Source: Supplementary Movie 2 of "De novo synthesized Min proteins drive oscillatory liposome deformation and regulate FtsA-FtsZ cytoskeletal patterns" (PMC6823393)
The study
The authors make the E. coli division-regulating proteins MinD and MinE from their genes in a cell-free expression mix (PURE system), on flat supported lipid bilayers or inside liposomes, and film how the proteins distribute on the membrane. No living cells are filmed.

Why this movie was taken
It belongs to the experiments in which both proteins are produced directly on top of the bilayer (DOPC/DOPG lipids) while it is imaged, so that one area can be followed as expression proceeds. The mix contains minD and minE DNA, extra ATP, DnaK chaperone mix and a trace (100 nM) of purified eGFP-MinD, kept at 37 °C. The grey signal is eGFP-MinD fluorescence (laser scanning confocal); brighter means more eGFP-MinD. The same field of view is shown in two clips played one after the other, first after 3 h and then after 4 h of expression; the hour between is not shown. Text cards appear in the file. The frame interval is not stated. Scale bar 10 µm.

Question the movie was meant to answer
How is MinD distributed on the membrane and how does this pattern behave over time at each of the two expression times?

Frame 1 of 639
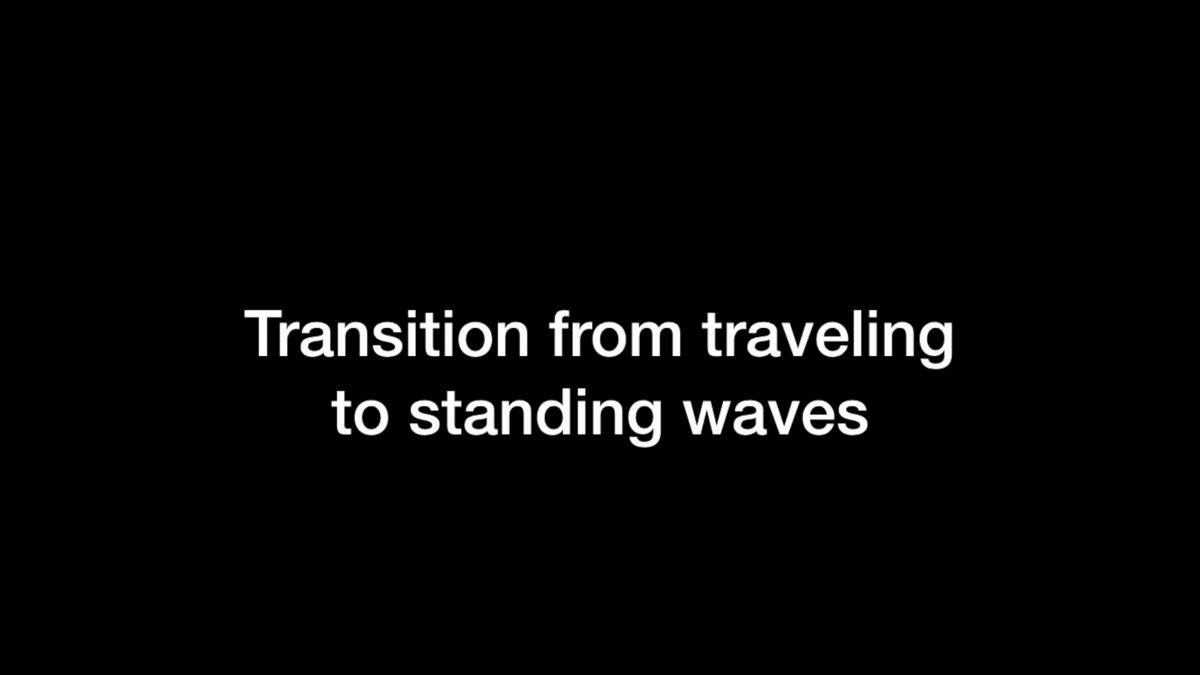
The system is a minimal version of the E. coli division-site selector, rebuilt without cells: ribosomes and enzymes of the PURE mix transcribe and translate minD and minE directly above a flat DOPC/DOPG bilayer. From other work, MinD binds ATP, dimerises and inserts its amphipathic helix into anionic membrane, where it recruits more MinD. MinE then docks on membrane-bound MinD, triggers ATP hydrolysis and releases it; MinD must exchange ADP for ATP in solution before rebinding. Cooperative attachment followed by delayed removal, coupled by diffusion, lets the proteins organise themselves. In the cell this gives pole-to-pole oscillation that keeps MinC, and so division inhibition, away from midcell; on open membrane it can give travelling or standing waves.

Because synthesis continues, protein amounts and the MinE:MinD ratio can drift, so the experiment asks whether the same membrane changes its mode of patterning between 3 and 4 h. The trace eGFP-MinD reports where the largely unlabelled MinD sits.

No membrane is visible yet: this frame is a title card announcing a "transition from traveling to standing waves". That is the authors' interpretation, and the state of MinD remains to be seen in the clips.

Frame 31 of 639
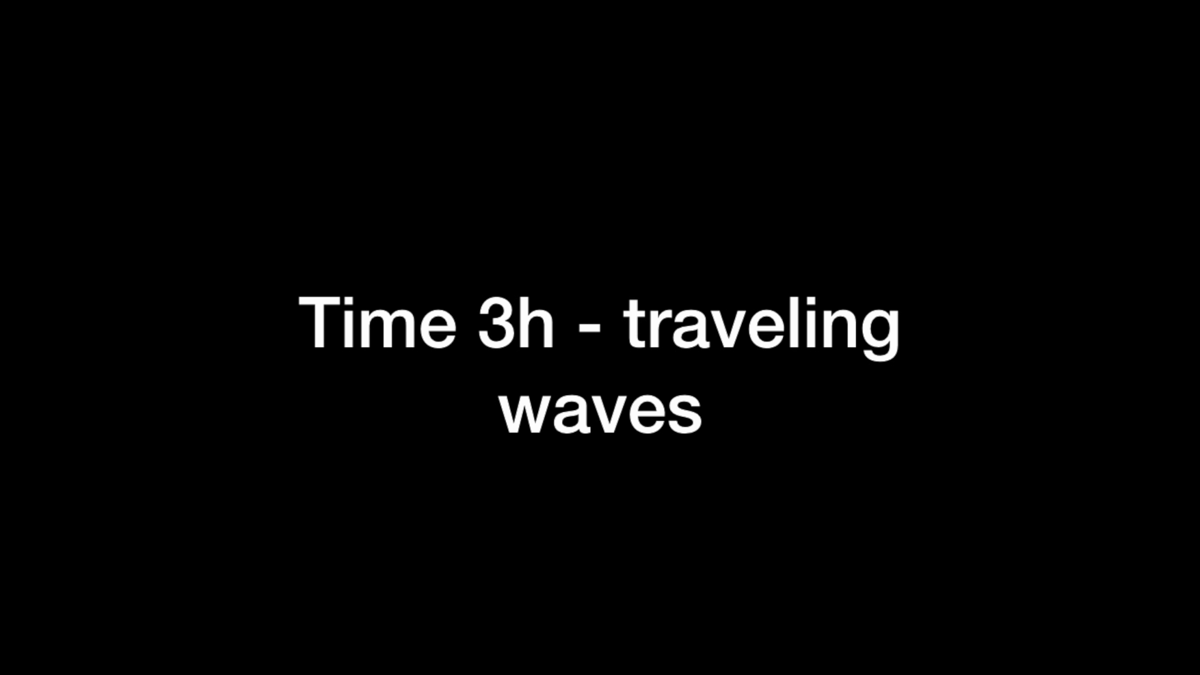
The Min system is still out of sight: this second card only sets the first clip at 3 h of expression and gives the authors' label for it, "traveling waves", so nothing about MinD can be read from the interval itself.

The label does make a testable prediction. If MinD travels, each band of eGFP-MinD should shift steadily in one direction, because MinD-ATP keeps binding bare membrane at the leading edge while MinE, accumulating toward the rear, strips it off. In earlier work with purified proteins, such bands had a sharp drop at the trailing edge, where MinE is densest relative to MinD. Individual molecules need not move with the band; they mostly bind, detach and rebind. A standing wave would instead brighten and dim in fixed places, with neighbouring zones alternating.

By 3 h the PURE mix has presumably made enough of both proteins to sustain this cycle, since the 100 nM tracer lacks MinE.

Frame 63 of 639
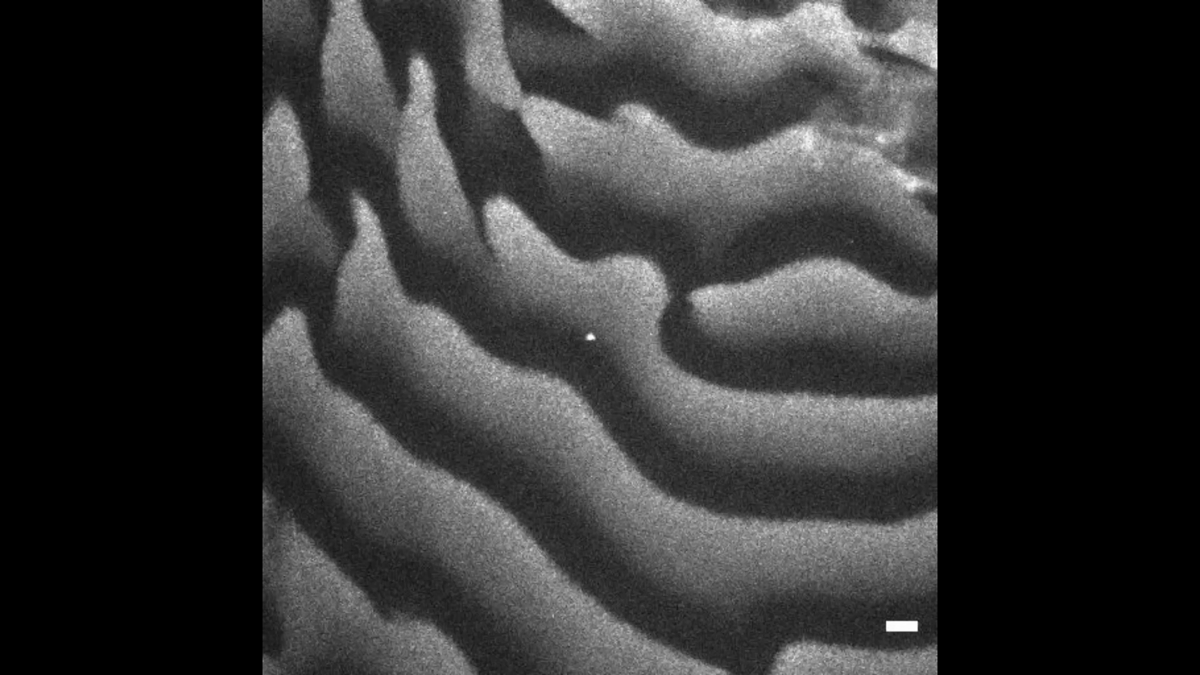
MinD has organised itself into membrane-bound bands, so by 3 h the mix has made enough MinD and MinE to pattern the bilayer. eGFP-MinD fills broad, curved stripes separated by MinD-poor lanes, repeating roughly every 40-45 µm. That is more than ten times the length of an E. coli cell; in earlier work on open membranes the wavelength varied with the MinE:MinD ratio and was around 30 µm at its shortest for wild-type MinE (PMC5473585).

Most stripes share one polarity: MinD density rises gradually from a diffuse edge, peaks, then drops abruptly at the opposite edge. This fits cooperative MinD-ATP binding at the front and MinE-driven release at the rear, as predicted for travelling bands. If so, they should move toward their diffuse side, but one frame cannot show motion. MinE itself is unlabelled, so its build-up at the sharp edge is inferred.

Some stripes stop at free ends or link to neighbours, probably where wavefronts of different direction or phase meet.

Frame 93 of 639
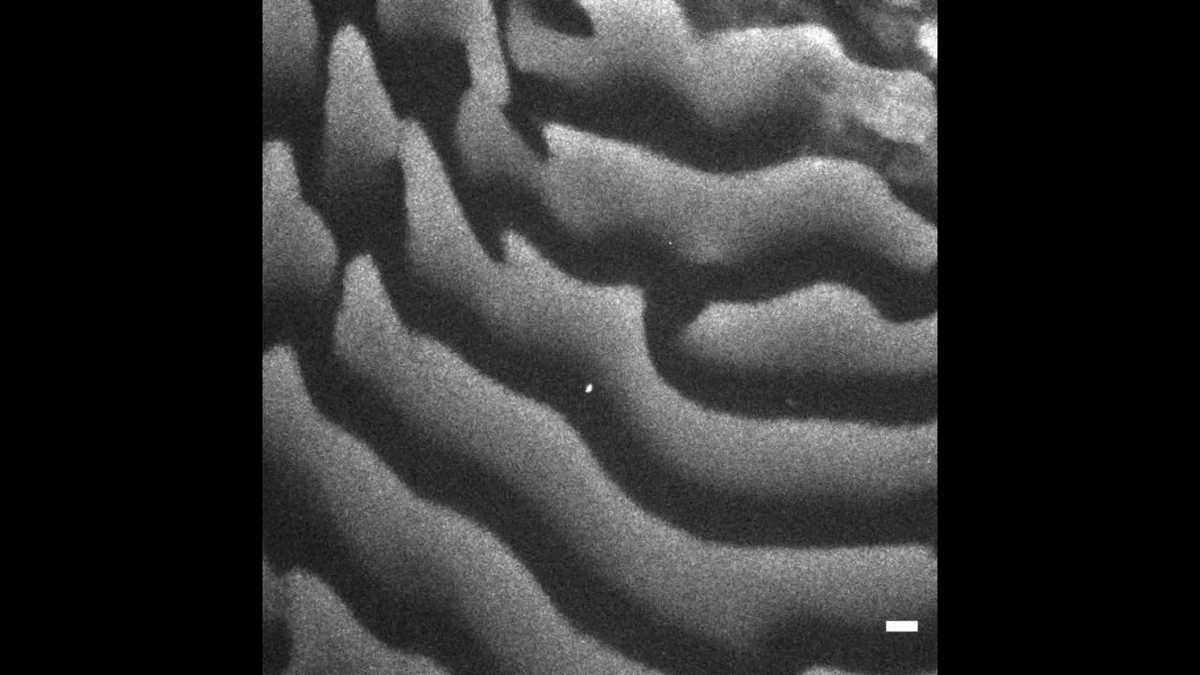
MinD now passes the test for travelling waves: the bands advance steadily toward their diffuse side, by roughly 8-10 µm in the broad, near-straight stretches, about a fifth of a spacing. MinD-poor membrane ahead gradually gains eGFP-MinD, while the sharp rear edge follows at a similar pace, so attachment in front and removal behind are nearly balanced and the bands keep their width. Uneven changes in outline argue against simple stage drift. Speed cannot be given without a frame interval.

The wavefronts also reshape. Small bumps on the rear edges flatten, and narrow free ends retract by up to about 20 µm, probably because MinE-driven release reaches them from both sides. Beside the central gap, a MinD tongue stays almost in place and brightens while the neighbouring front catches up; perhaps MinD there ran ahead of the front and then paused. The irregular membrane patch gains eGFP-MinD unevenly, so local membrane properties may disturb the wave.

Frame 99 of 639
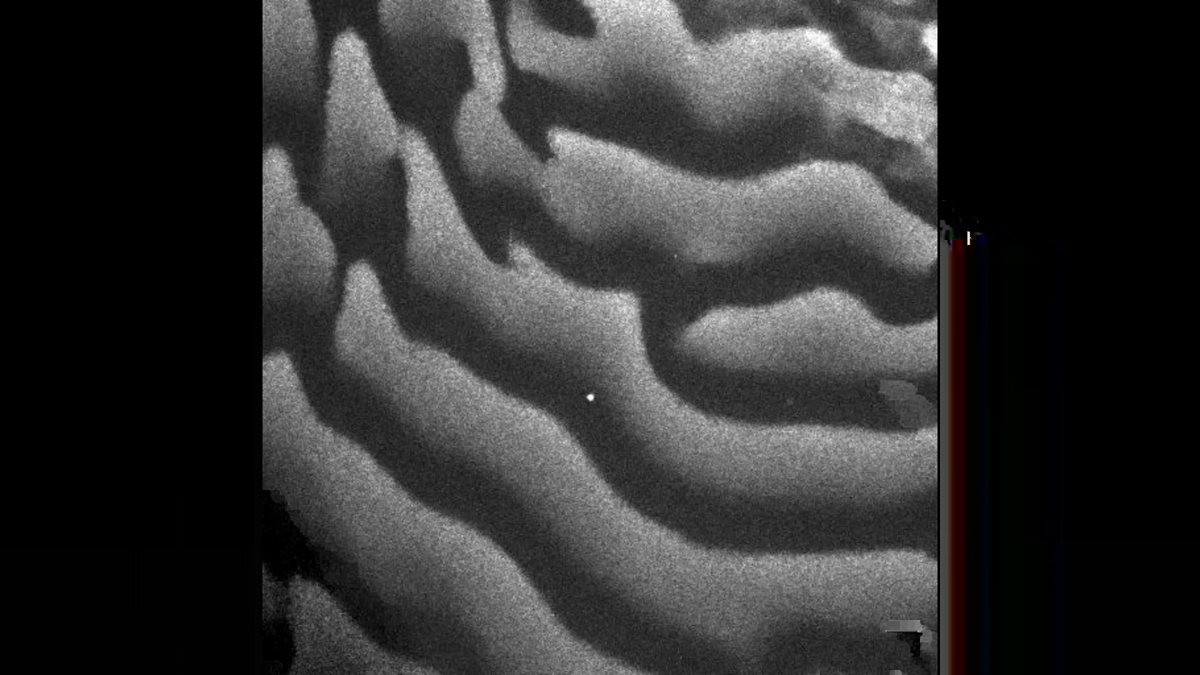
MinD is still travelling in the broad bands: their sharp rear edges move on by about 2 µm in the same direction as before, roughly one-twentieth of a spacing. Per frame this is close to the earlier rate, so attachment and release seem to be running steadily rather than in pulses. So short a step cannot show whether any part of the field alternates in place, as a standing wave would. A faint mark on the membrane and the irregular patch stay in place while the bands pass, which strengthens the case against stage drift.

The rear edges keep losing their protrusions. The small spike on the middle band shortens, and the shoulder beside the central gap is trimmed back slightly. MinD at such points is exposed on several sides, so MinE probably removes it sooner than from a straight edge.

The black area at the lower left and the blocky patches at the right are video decoding faults, not MinD loss or gain.

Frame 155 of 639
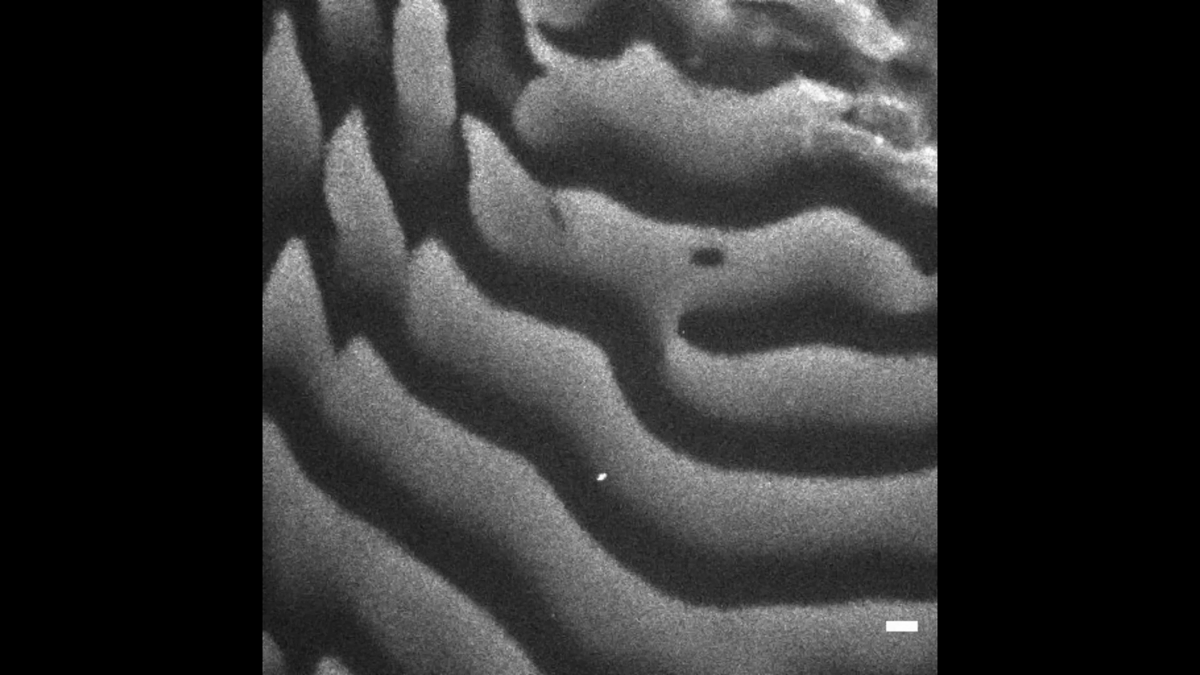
MinD keeps travelling, its rear edges advancing another 12-17 µm at roughly the earlier rate, while the wavefronts reconnect. Near the centre, eGFP-MinD first rises faintly across the gap between the free-ended band and the band behind it, then thickens into a bridge. The MinD-poor lane now ends blindly there. Probably MinE had cleared enough from this strip for MinD to rebind, seeded by both neighbours.

MinD also leaves from inside a band: a small hole opens well ahead of the rear edge and grows in place. It lies where a bright MinD patch stood at the leading edge earlier, so MinD appears to be released first where it bound first. That suggests each membrane spot runs its own attachment-release cycle, with MinE catching up after a delay. A slit opening along the seam between two newly merged segments may have the same cause.

The fingers at the upper left behave differently: one column fills almost in place while the strand beside it thins and is nearly lost, so neighbouring columns exchange MinD there much as a standing wave would. The irregular patch clears into a mesh with MinD-rich rims.

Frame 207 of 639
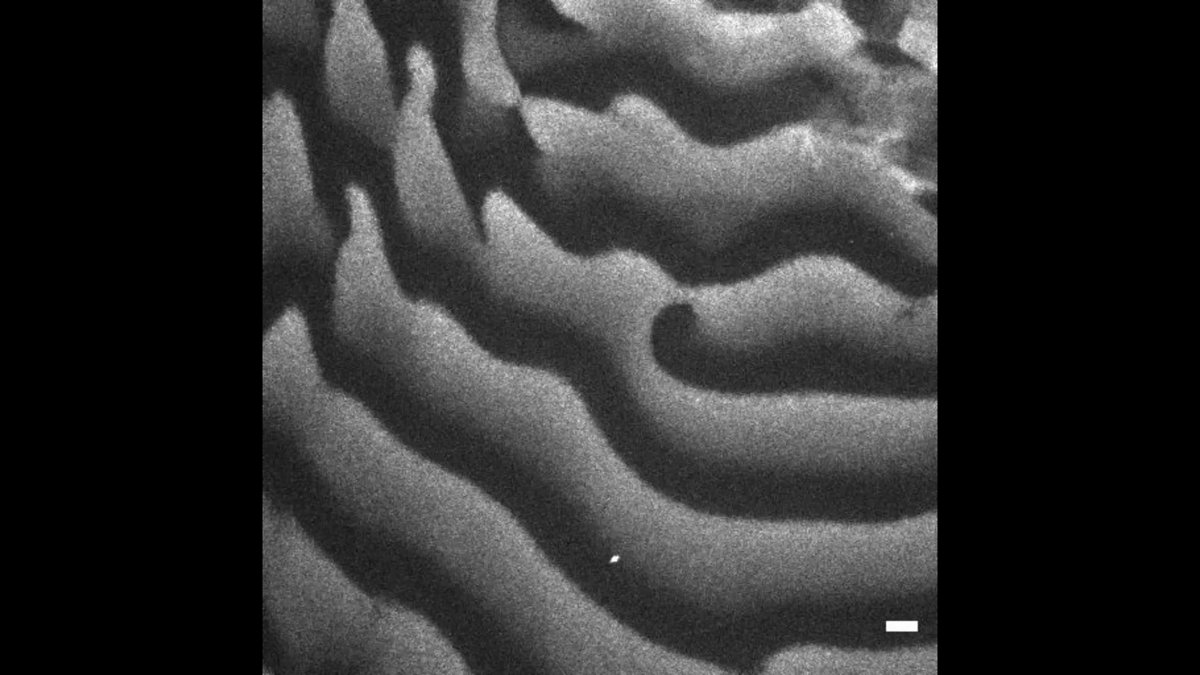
MinD keeps travelling, its broad rear edges advancing about 15 µm, and one full cycle is now complete: by frame 207 the field nearly repeats its layout at frame 63, so each membrane spot fills and empties about once every 144 frames. The hole and the slit have both broken through to the MinD-poor lane behind them and become notches, then smooth out. This supports local release running ahead of the main rear edge, which then catches up.

The bridge stays joined to the band ahead, but MinD leaves its inner side: the blind end of the lane widens and hooks backward into the band, leaving only a thin neck below the former hole. MinE is probably releasing MinD there from both faces. If the neck breaks, the free end passes to the band behind. That band already sends a faint MinD bulge toward the neck, perhaps the start of another bridge.

A bright particle travels roughly with its MinD-poor lane while marks on the membrane stay put. In earlier work Min waves moved membrane-attached proteins along with them (PMC6158289), but fluid flow could also explain this.

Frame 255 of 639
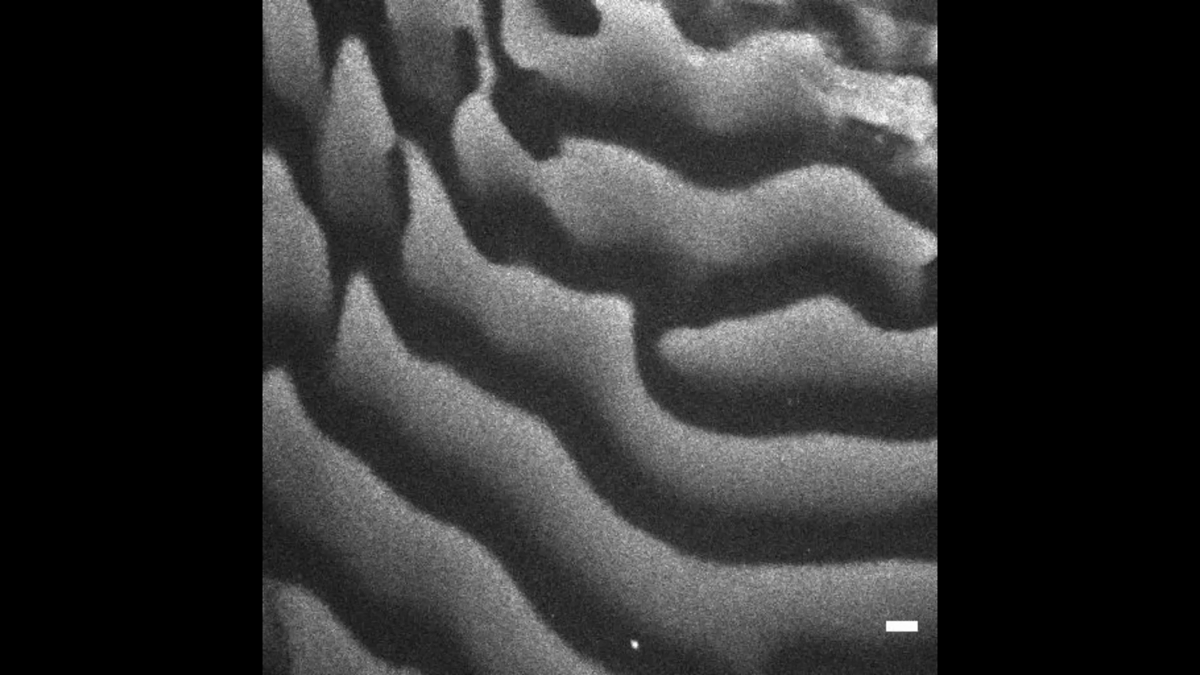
MinD has completed the partner exchange. The thin neck thinned gradually, then broke within a few frames, probably because MinE was releasing MinD from both faces. The left-hand band now runs through the bridge into the band ahead, and the free end has passed to the band behind. Counted in bands the defect has slipped back by one, but on the membrane it has hardly moved: the new free end lies within about a third of a spacing of the old one. It is therefore a nearly fixed flaw in the pattern past which successive bands must travel.

The new free end does not simply retract. eGFP-MinD reappears faintly in the hook of membrane cleared earlier and brightens into a tapered tip as the old stump is trimmed, so that membrane was ready to bind MinD again. The bulge from the next band brightened but formed no bridge; its own front has nearly caught up.

Broad rear edges advance about 15 µm, at the earlier rate, while narrow finger tips retract farther. These are still travelling waves.

The bright particle stays in its lane but also slides steadily along it. The sliding suggests fluid flow; whether the waves also push it cannot be told.

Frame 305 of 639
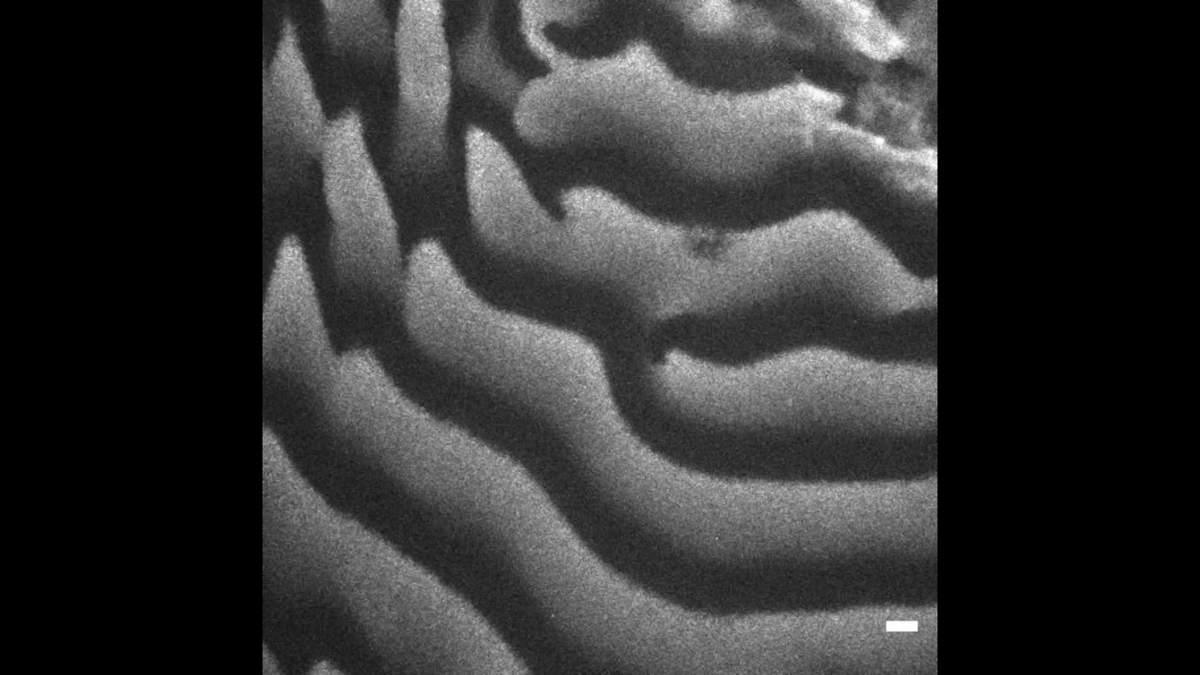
MinD keeps travelling at the earlier rate, with broad rear edges advancing about 14-15 µm, and release again starts inside a band. In the band behind the free end, a faint dimming appears just ahead of the rear edge and deepens within several frames into a ragged hole. It opens within about 4 µm of the place where a hole opened in the previous band, roughly one cycle ago. This membrane again lay in a leading bulge, so release may be timed from early binding, but a local flaw in the membrane would also make a hole recur at one spot. A slit along the seam to the left does the same: it opens, then joins the lane behind as a hooked notch.

The same band again sends a pointed MinD tongue toward the free end. The tongue brightens, but a MinD-poor gap remains, and the free end's rear corner is now being nibbled away, so no new bridge has formed.

The irregular patch once more clears from within, leaving MinD-rich rims, which points to a persistent membrane irregularity. In the fingers at the upper left, a column again fills almost in place while the strand beside it disappears, as one cycle before. That corner alternates column by column although the broad bands travel.

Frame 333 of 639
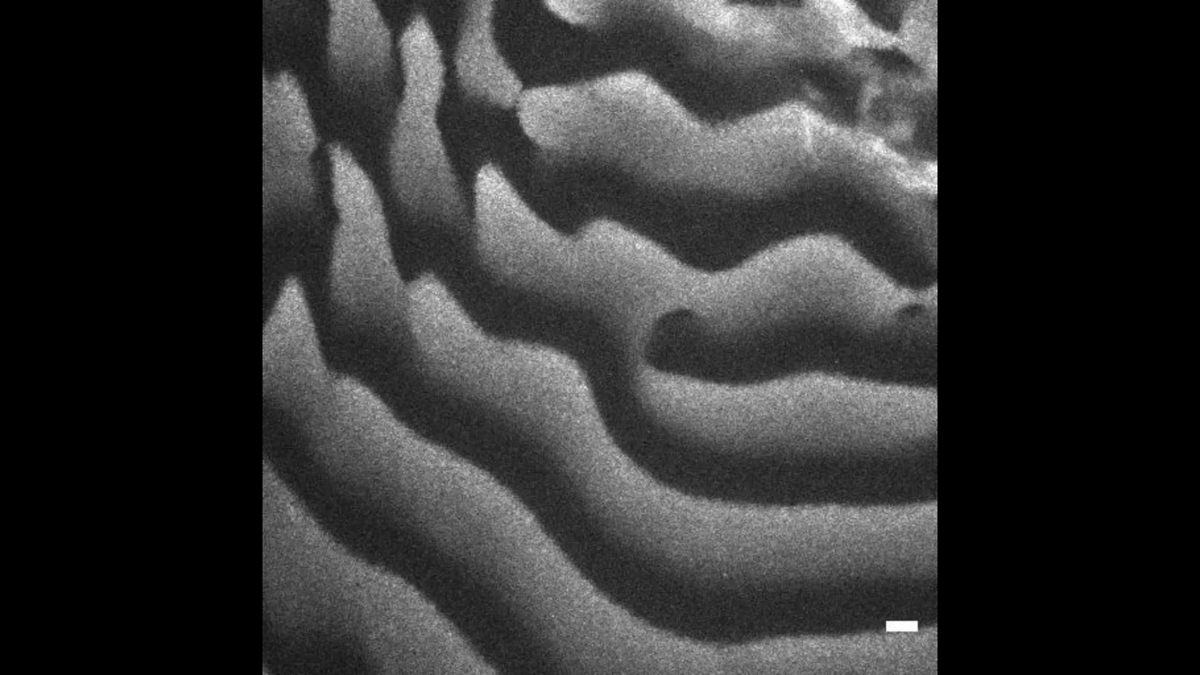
MinD has now built the bridge that was missing before. eGFP-MinD first rises faintly across the gap beside the free end, then brightens into a thin arc joining it to the band behind, while the free end's ragged rear corner is trimmed away. The free end did not grow out to meet the tongue; the membrane between them filled in place, probably by MinD rebinding where MinE had fallen low. The MinD-poor lane now ends in a rounded pocket with an unusually sharp edge, suggesting that release still acts around its tip. This repeats the first step of the earlier partner exchange at nearly the same place on the membrane, but some 45 frames later than one full cycle would predict, so the defect keeps less regular time than the bands. No neck has broken yet.

The hole in the band behind opens into its rear lane within a few frames and smooths into a shallow dip, as the earlier one did. Near the top, a thin MinD strand disappears, while a neighbouring finger brightens and reaches the band's blunt end.

Broad rear edges advance about 8 µm, at the earlier rate, so travelling waves persist while their connections change.

